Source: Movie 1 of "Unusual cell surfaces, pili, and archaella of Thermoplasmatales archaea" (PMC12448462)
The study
The authors examine two acid-loving archaea of the order Thermoplasmatales, Cuniculiplasma divulgatum and Oxyplasma meridianum, which belong to a group that mostly lacks the crystalline protein coat (S-layer) found around many archaea. They use electron cryo-microscopy, RNA sequencing and live imaging to ask what surface filaments such cells can make and whether they are used for movement.

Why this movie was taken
It belongs to the live-cell test for twitching motility (surface movement by extending and retracting pili) in C. divulgatum. Cells of strain S5, with no mutation or fluorescent marker described, were grown in liquid culture to an OD600 of 0.3 or 0.5 (which one is shown is not stated) and filmed on a heated stage at 40 °C. Single panel, transmitted light, 100× oil DIC objective; grey levels are optical contrast, not a reporter. Recorded at 1 frame per second for about 5 min; the printed clock reads minutes:seconds, 00:00 to 04:43. No scale bar is visible. Similar recordings were analysed by automated cell tracking.

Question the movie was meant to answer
Do C. divulgatum cells show twitching motility under these conditions?

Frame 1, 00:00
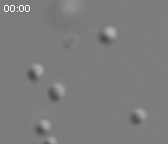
Cuniculiplasma divulgatum cells are resting at or near the imaging surface, in focus and well separated, so each can be followed as an independent test of movement. From other work, these archaea grow on peptides in strongly acidic water. They have no rigid wall, and a tetraether-lipid membrane helps them keep the cytoplasm far less acidic than the medium. With no S-layer either, their filaments must be anchored in and assembled at the membrane itself. Archaeal type IV pili are built from small pilin subunits by an ATPase-driven machine, and commonly serve adhesion. Twitching additionally needs a pilus to attach, retract and drag the cell, yet most archaea lack a recognisable copy of the bacterial retraction motor, PilT.

The five whole cells here are rounded to slightly oval, as expected without a wall. The larger, oval one may be closer to division or simply irregular in shape. A strongly blurred body is probably a cell floating outside the focal plane. Pili are too thin for DIC, so only their effect on cell position could show. Twitching should give jerky, independent, net displacement; tethered cells should jiggle in place, free cells diffuse, and flow carry neighbours together. One frame cannot yet distinguish these.

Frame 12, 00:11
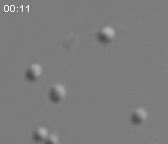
Most of these *C. divulgatum* cells are held near the surface rather than travelling. The oval cell, the two smaller cells above it and the isolated cell far to its right each end only about a tenth of a cell width or less from where they began, in differing directions, so neither flow nor stage drift explains all the movement. Their holds are not equally tight: the uppermost cell rocks back and forth by up to about a quarter of a width between one second and the next, while the oval and isolated cells hardly quiver. The exception in net travel is the cell nearest the partly visible neighbour: it moves almost half a cell width until the two nearly touch, advancing unevenly, with a pause from about 00:06 to 00:09.

That stop-and-go approach invites a pilus-pull reading, but thermal motion suffices. If cells are about 1 µm wide, a freely diffusing one should wander several micrometres in 11 seconds, so even this cell is slowed, probably by drag near the surface or weak, flexible attachment. The blurred cell moves much faster and leaves view within seconds, as expected of one suspended above the surface. One approach does not establish twitching; repeated jerks that add up to net travel would.

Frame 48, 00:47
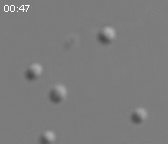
The cells are behaving as tethered bodies shaken by thermal motion, and no strong pull shows. Over 36 seconds the oval cell and three of its rounded neighbours end within about a tenth of a cell width of where they began; their small shifts reverse rather than add up. Freely diffusing cells this size should have wandered many micrometres, so these are probably attached, whether by pili or by direct membrane contact.

The pair that had nearly touched separates and then meets again. The partly visible neighbour is gone from view by 00:12, returns almost against the remaining cell from about 00:24 to 00:34, then leaves again, so neither contact produced lasting adhesion; the return could reflect a slack tether on the neighbour or chance. The remaining cell barely moves until 00:23, then creeps about half a cell width toward the side where the neighbour lay, even after it has gone, which makes a pilus between the two an unlikely cause. Looser attachment, with slow slipping or local drift, would explain this. *Sulfolobus acidocaldarius* twitches without a PilT homologue [PMC11178785], so retraction cannot be excluded, but one slow mover is weak evidence for it.

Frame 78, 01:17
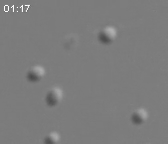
The oval cell, steady until now, is loosening from a fixed position without gaining a clear directed run. It creeps about a quarter of a cell width sideways, mostly after 00:57, and shows a narrower outline by 01:17. A non-spherical cell turning or tilting on its contact would look like this; the soft, wall-less body could also be deforming slightly. Its small upper neighbour also changes outline and shifts by about a sixth of a width the other way, so their centres end slightly closer, by little more than a tenth of a width. The two cells farther away end close to where they began.

The lowest cell, already the loose one, slips another quarter of a width in roughly the opposite lateral direction to the oval cell, so flow or stage drift cannot explain both. If cells are about 1 µm wide, these creeps average only around 10 nm per second, whereas single pili retract at up to about 1 µm per second in bacteria and 0.3 µm per second or more in *S. acidocaldarius* [PMC11178785]. Without any snap, thermal slipping on weak attachments is probably sufficient, though very slow pulling cannot be excluded.

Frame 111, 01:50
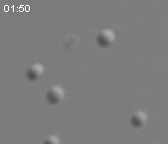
The cells still behave as loosely attached bodies, with no pilus-like snap. The oval cell keeps its elongated outline until about 01:39, then becomes distinctly rounder by 01:50 while moving only about a tenth of a cell width. That reversible change suits a non-spherical cell turning on its contact, or a soft, wall-less body relaxing. It makes my first suggestion that this cell was closer to division less likely, since no constriction appears.

The two cells farthest from it slip nearly in step, each by about a fifth of a width, and keep almost the same spacing. Slow drift or flow is therefore a simpler explanation than coordinated pulling. The oval cell and its upper neighbour shift slightly the opposite way, so uniform drift is not the whole story; local tether slack or slow pulling remains possible. The lowest cell slips mainly before 01:28, then nearly stops, as a weak attachment catching again would allow.

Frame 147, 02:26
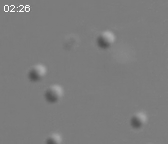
The attached *C. divulgatum* cells keep rocking and slipping in place, and none starts a sustained run. The oval cell lengthens again from about 01:56 to 02:14, then rounds up by 02:20. The repeat, with no constriction, favours a non-spherical body tilting on its contact, though soft-cell deformation remains possible.

The oval cell and its upper neighbour end about a fifth of a cell width closer, mostly after 02:08. A pilus linking them could do this, but so could two independent thermal shifts, and neither cell snaps inward. The lowest cell slips by a similar small amount, mainly before 02:08, then holds again, as an intermittently catching attachment would. The two distant cells barely move.

A strongly blurred cell, presumably suspended, gives a useful comparison: it appears around 02:20 and, if the same one, has travelled nearly three cell widths by 02:26. Free diffusion could account for that, supporting the view that the focused cells are restrained rather than twitching.

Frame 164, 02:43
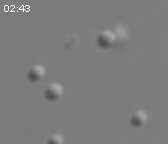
A drifting *C. divulgatum* cell reaches the uppermost attached cell and lingers there, which suggests a loose tether or a chance encounter. It sharpens beside the attached cell's lower right at 02:32, overlaps it at 02:33, nearly vanishes against it by 02:34 and shows just above it at 02:36. It then swings out to more than one cell width by 02:38, comes back to overlap again at 02:41, and hovers at the upper right through 02:43. It overlaps the attached cell while still blurred, so the two are probably at different heights.

If cells are about 1 µm wide, a free one should wander several micrometres in 17 seconds, yet this one goes out and returns, and is about one cell width away at the end. A flexible pilus or other adhesive contact could hold it that way, but so could slower diffusion near the surface, or chance. My use of it as a freely diffusing comparison is therefore less secure. The attached cell barely moves, so no pull on it is evident.

The other attached cells shift by only about a tenth of a width or less. The oval cell and its neighbour come no closer in any clear way, which weakens the idea of a shortening link between them.

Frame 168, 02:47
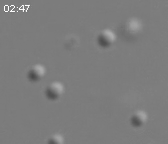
The drifting *C. divulgatum* cell is moving away from the uppermost attached cell, so their closeness looks more like a passing encounter than a short, firm link. Their centre spacing grows from about one cell width to about one and a half, but unevenly: the drifter moves off by 02:44, hovers and turns back slightly by 02:46, then shifts more than half a width outward in the last second. Such reversals fit thermal wandering. The attached cell hardly responds, so no pull between them shows.

The drifter's steps are still smaller than free diffusion would typically give a cell about 1 µm wide, which is over a micrometre each second. Extra drag near the surface, or a long, slack filament to either cell or glass, could slow it; a few steps cannot decide.

A very faint, diffuse patch above the isolated cell from 02:45 is probably another suspended cell. The attached cells shift by less than a tenth of a width, with no twitching run.

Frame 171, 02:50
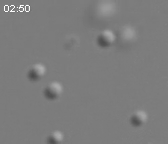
The drifting *C. divulgatum* cell turns back toward the uppermost attached cell, so my reading of a passing encounter now looks premature. It moves outward by about a third of a cell width until 02:48, barely shifts, then returns by more than half a width at 02:50, blurring further as it does. It is therefore also changing height, as thermal wandering in three dimensions would do. A slack tether could produce the same return. The attached cell shows no matching jerk, so a taut pilus pulling the two together is not supported.

A second, more blurred cell enters just above them and covers roughly a cell width between 02:49 and 02:50, about what free diffusion allows, though one step cannot exclude local flow.

The lowest cell slips about a fifth of a width toward the oval cell, small enough for slack in a weak attachment. The oval cell shifts less than a tenth, and the isolated cell holds still. No cell makes a twitching run.

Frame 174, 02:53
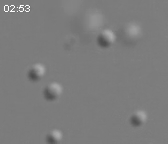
The drifting *C. divulgatum* cell is still loitering beside the uppermost attached cell, keeping a slack-tether explanation open. It shifts by only about a tenth of a cell width per second until 02:52, then moves outward by about a third of a width and sharpens slightly, so it has also changed height. It has stayed roughly one to two widths away since about 02:43. Slower diffusion near the surface or chance could still explain this, and the attached cell does not move in response.

The suspended cells above give a faster comparison. One blurred body lies near the edge of view at 02:51 and 02:52, and two are visible at 02:53. Which is the earlier cell is unclear, but either match requires about a cell width or more in one second. That is ordinary free diffusion, and its direction differs from the drifter's, so shared flow is unlikely.

The oval cell shifts sideways by under a tenth of a width and returns; the lowest slips similarly. Neither makes a twitching run.

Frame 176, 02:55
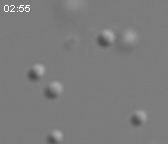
The drifting *C. divulgatum* cell again reverses toward the uppermost attached cell without reaching it, the hovering expected of thermal motion slowed near the surface or limited by a slack tether. It barely shifts until 02:54, then moves almost half a cell width in one second, partly inward and partly along the attached cell's flank. Their spacing falls only from about one and a half widths to a little over one. That sideways component is unlike a pilus reeling straight in, and the attached cell gives no matching jerk. Still, one step each second could hide a brief pull.

Only one suspended body is clear at 02:54. If it is the nearer of the earlier two, it moves about a third of a width, then about one width by 02:55. Such uneven steps are ordinary for diffusion, so the drifter's small steps alone cannot prove tethering.

The oval cell edges about a tenth of a width, while the lowest slips and returns, still fitting loose attachment rather than twitching.

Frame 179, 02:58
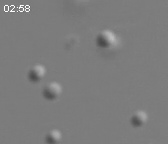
The drifting *C. divulgatum* cell now wanders back over or under the uppermost attached cell, another in the series of close encounters since 02:32. It edges outward until 02:56, jumps about three-quarters of a cell width inward by 02:57, then slides roughly half a width or more along the attached cell's flank by 02:58. It stays strongly blurred where the two outlines overlap, so it is probably passing at another height rather than pressing against its neighbour. The overlap also makes the attached cell's edge look extended.

The inward jump alone could be read as a pilus pull, but its size is ordinary for diffusion and it follows an outward step. The later sideways slide is unlike a straight reel-in, and the attached cell gives no clear recoil. Repeated returns keep a slack tether possible, although a cell wandering near a surface can also return by chance.

The oval and lowest cells each shift about a tenth of a width, while the isolated cell barely moves, so none shows a twitching run.

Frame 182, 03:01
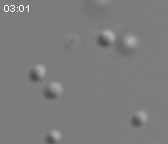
The drifting *C. divulgatum* cell has slid clear of the uppermost attached cell again, so this latest overlap left no lasting adhesion. It moves outward by roughly half a cell width by 02:59, continues more slowly to 03:00, then shifts mostly along the attached cell's flank and sharpens by 03:01, so its height is changing too. The attached cell regains its compact outline without clear recoil, which supports overlap at different heights over firm contact.

Outward steps that shrink and then turn sideways could mean a slack filament reaching its limit, but thermal wandering near the surface makes the same pattern. They do not resemble a pilus reeling the cell in. The drifter has loitered here for nearly half a minute, which keeps a long, loose tether possible without proving it.

Another suspended cell appears intermittently at the edge of view. The oval cell and its neighbour shift less than a tenth of a width, and the lowest and isolated cells barely move, so no twitching run shows.

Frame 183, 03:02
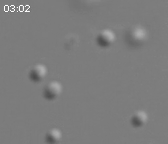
The drifting *C. divulgatum* cell moves farther from the uppermost attached cell, by more than half a cell width in one second, so the earlier shrinking outward steps did not mark the end of a tether. Their spacing grows from about one and a third widths to about one and three quarters. That is still within the roughly two-width range it has kept to since 02:43, so a longer slack filament remains possible. The step is also ordinary for thermal wandering slowed near the surface, and it points away from the neighbour, opposite to what a retracting pilus between the two would do. The attached cell shows no recoil.

The suspended cell at the edge of view shifts roughly the same distance in the opposite lateral direction, so shared flow is an unlikely cause.

The oval cell, its neighbour and the lowest cell jitter by less than a tenth of a width, and the isolated cell holds still. None twitches.

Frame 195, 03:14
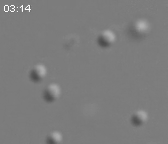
The drifting *C. divulgatum* cell now behaves as if it has been caught. Its steps, about two-fifths of a cell width per second until 03:02, fall to about a fifth and no longer add up: it jitters around one place until 03:06, shifts about a quarter of a width by 03:07, is back by 03:09, and ends under half a width from where it was at 03:02, sharpening as its height changes. The long slack tether I favoured fits this stretch less well than a closer hold, probably by adhesive contact or a short filament, perhaps to the glass. Slow near-surface diffusion now seems less sufficient. It moves slightly away from its neighbour, so no retraction toward it shows.

Faint suspended patches cover two to three widths between views two seconds apart, if they are one cell, as free diffusion allows.

The oval cell and its upper neighbour are at their closest near 03:06, their centres about three-fifths of a width nearer than at 00:47. The gap closed too slowly for any snap, and it is already reopening as the oval cell lengthens again and edges about a tenth of a width away. The lowest cell jitters by a similar amount; the isolated cell holds still. None twitches.

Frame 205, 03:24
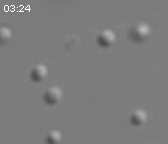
The drifting *C. divulgatum* cell is held more tightly still, supporting a hold closer than my earlier long slack tether. It sharpens by about 03:16, so it has come nearer the height of the attached cells, and its steps halve again to about a tenth of a cell width per second, ending only about a fifth of a width from its 03:14 position while its spacing from the neighbour hardly changes. Another contact forming, or the same contact shortening, would do this. The attachment itself is invisible, so a short filament, direct membrane contact with the glass or unusually strong surface drag all remain possible.

The oval cell rounds again and slips about a sixth of a width away from its upper neighbour, mostly by 03:19, then nearly stops. That suits a tilting, loosely attached body and further weakens a shortening pilus between them. The other attached cells shift by under a tenth of a width.

Suspended cells continue to wander overhead. One comes into much sharper focus at the edge of view by 03:24, probably having reached the height of the attached cells; whether it adheres is not yet clear. None makes a twitching run.

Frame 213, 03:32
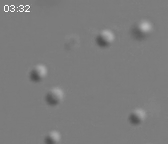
The *C. divulgatum* cell that reached the attached cells' height by 03:24 was not held there: it keeps moving sideways, only a sliver shows at the edge of view at 03:25, and it is gone by 03:26. It could still attach out of sight, so this is not a clear failure to adhere. A blurred suspended body shows right beside the isolated cell at 03:25 and 03:26, then, if the same one, stands more than a width away by 03:27 and is gone by 03:29, with no capture and no recoil. Another keeps reappearing at the edge of view above the uppermost cell, as it has on and off since 02:49; either one cell is loosely confined there or several pass in turn.

Against these passers-by, the former drifter looks firmly restrained. It jitters around one spot until 03:31, then steps about a fifth of a width away from its attached neighbour, opposite to a pull between them. Slack in a short adhesive contact would allow this.

The oval cell slips about a tenth of a width farther from its upper neighbour, again arguing against a shortening link. The other attached cells shift slightly in one shared direction, possibly stage jitter. None twitches.

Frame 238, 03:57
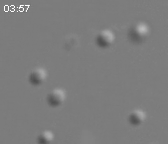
The *C. divulgatum* cells stay restrained, but the lowest one makes another slow creep, about two-fifths of a cell width over 25 seconds. It matches the pace of its creep before 00:57 but runs the other way, undoing much of that earlier slide across the surface. It keeps nearly the same direction and speeds up after about 03:44, so slow pulling or pulled-out slack deserves mention. If cells are about 1 µm wide, though, this is under 20 nm per second with no visible snap, so thermal slipping of a weak attachment suffices, and slipping out and back is what a random walk gives. The oval cell edges slightly the opposite way, so shared flow is unlikely.

The former drifter rocks outward along its neighbour's flank until 03:44, swings back by about a quarter of a width by 03:49, and ends slightly closer than at 03:32. That pivoting suits a short, flexible hold. The approach is gradual and the neighbour does not move, so it is weak evidence of retraction.

The oval cell's upper neighbour slips about a fifth of a width, mostly after 03:44, yet their spacing hardly changes, again arguing against a shortening link.

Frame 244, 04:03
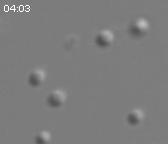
The former drifter is swinging outward again on what looks like a short, flexible hold, so its inward swing before 03:57 was probably not the start of a retraction. It moves mainly along its attached neighbour's flank, about a fifth of a cell width by 03:59, gives back half of that in the next second, then resumes to end roughly a quarter of a width out. It also sharpens slightly, so its height is changing, as pivoting on a contact would allow. Their spacing increases by only about a tenth of a width and the neighbour barely moves, opposite to a pilus shortening between them. A pull toward something unseen cannot be excluded, but the backward step suits thermal rocking better.

The lowest cell slips another sixth of a width without a snap. The isolated cell and the oval cell's upper neighbour shift slightly the same way, so a little stage drift may contribute, although the oval cell hardly shares it. The oval cell and its neighbour keep their spacing. None makes a twitching run.

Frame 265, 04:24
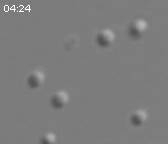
The lowest *C. divulgatum* cell makes its most step-like slip of this stretch, as a weak attachment letting go and catching again could allow. It nearly holds its place until 04:17, moves about a quarter of a cell width by 04:20, then creeps only slightly farther. If cells are about 1 µm wide, that averages some 80 nm per second, faster than its earlier creep but below the 0.3 µm per second of retracting pili in *S. acidocaldarius* [PMC11178785]. A brief pilus pull could be hidden here, but one short step does not make a twitching run, and thermal slack suffices.

The oval cell slips the same way by nearly a fifth of a width, mainly by 04:10, and the isolated cell drifts a similar distance more gradually. Their shared direction suggests some drift or weak flow, although the different timing, and the oval cell's upper neighbour shifting slightly otherwise, leave room for independent slipping. The oval cell's spacing from that neighbour widens, again unlike a shortening link.

The former drifter stays within about a tenth of a width of one place, and its steps are down to about a twentieth of a width per second, so its hold has kept tightening since it was caught.

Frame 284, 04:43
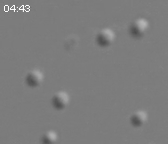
The *C. divulgatum* cells end the movie still rocking on their attachments. The oval cell's upper neighbour makes the clearest slip: it barely moves until about 04:37, then shifts just over a tenth of a cell width away from the oval cell. Their spacing widens by about a sixth of a width, again opposite to a shortening link. The former drifter swings outward by about a tenth of a width until 04:34 and gives that back by 04:40, and from second to second it is now nearly as still as the other attached cells. The lowest cell shifts only about a tenth, so its step before 04:20 did not begin a run.

Over nearly five minutes, the five cells present from the start end only about 0.1 to 0.8 cell widths from their starting places, so this movie gives no good evidence of twitching under these conditions. In comparable five-minute recordings, twitching *S. acidocaldarius* cells moved 5.7 µm on average, and mutants unable to assemble the pilus wobbled in place [PMC11178785]. With few cells and one frame per second, brief or rare retractions cannot be excluded. Any pili present could be acting as static adhesive tethers, but that is a guess, because direct membrane contact would look the same here.

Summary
*Cuniculiplasma divulgatum* cells mostly stay weakly held at the surface while thermal motion rocks them. They have no rigid wall or S-layer, so any adhesive filament must be anchored in the membrane; direct membrane contact could also hold them. In other work, strain S5 encodes type IV pilus parts, pili were occasionally seen on the species, and no motility was observed [PMC5155288]. Of the five whole cells at 00:00, all remain at 04:43, displaced by only about 0.1 to 0.8 cell widths. The lowest and oval cells slip most, in slow creeps, pauses and reversals, and the isolated cell hardly moves. The lowest cell slides across the surface by 02:43 and is back near its starting side by 04:03. The oval cell also lengthens and rounds repeatedly (00:57–03:24), probably by tilting on its contact.

Suspended cells wander past much faster. One reaches the uppermost attached cell around 02:32, overlaps it several times until 02:58, then moves off. From 03:02 it becomes restrained about two widths away, and it remains there, sharper and ever stiller, until the end. It was probably captured by the glass. Another cell reaches this height by 03:24 but leaves view sideways by 03:26. No division is visible.

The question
No cell shows convincing twitching here. In *Sulfolobus acidocaldarius*, twitching is a jerky random walk averaging 5.7 µm in five minutes, driven by pili retracting at 0.3 µm per second or more, and mutants unable to assemble the pilus wobble about a fixed point [PMC11178785]. The cells here resemble the wobblers: shifts are small and often reverse. The drifter's jumps at 02:55–02:58 include sideways and outward steps, as diffusion would. The most step-like slip, by the lowest cell at 04:17–04:20, does not begin a run.

The movie answers partly: it argues against sustained twitching in these few cells at 40 °C, but one frame per second could miss brief pulls, and very slow pulling would resemble slipping. Pili are invisible, so their presence is untested. More cells and a twitching positive control are needed.

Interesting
First, a wandering cell is caught and its hold tightens. Its steps fall from about 0.4 cell widths per second before 03:02 to 0.2, then 0.1 after 03:14, and about 0.04 at the end. The uppermost cell also quiets, from about 0.09 to 0.02, between the first and last half-minutes. This could be adhesion maturing as contacts multiply. I am confident of the quieting, but not of its cause. Fast tracking with interference reflection microscopy, before and after shearing off filaments, could separate pilus from membrane contact.

Second, the oval cell and its upper neighbour draw about 0.6 widths closer between 00:47 and 03:06, then separate by slightly more. Independent slipping is likelier than a link, with moderate confidence, although motor-independent retraction at around 40 nm per second is known in *Neisseria* [PMC11178785]. Comparing energy-depleted or unpiliated cells would test this.

Third, the oval cell's outline changes reversibly without constriction. Tilting of a non-spherical body seems likelier than deformation of the soft envelope, with moderate confidence. Fast three-dimensional imaging with an acid-stable membrane dye would distinguish them: tilting preserves the cell's three-dimensional shape, whereas deformation changes it.

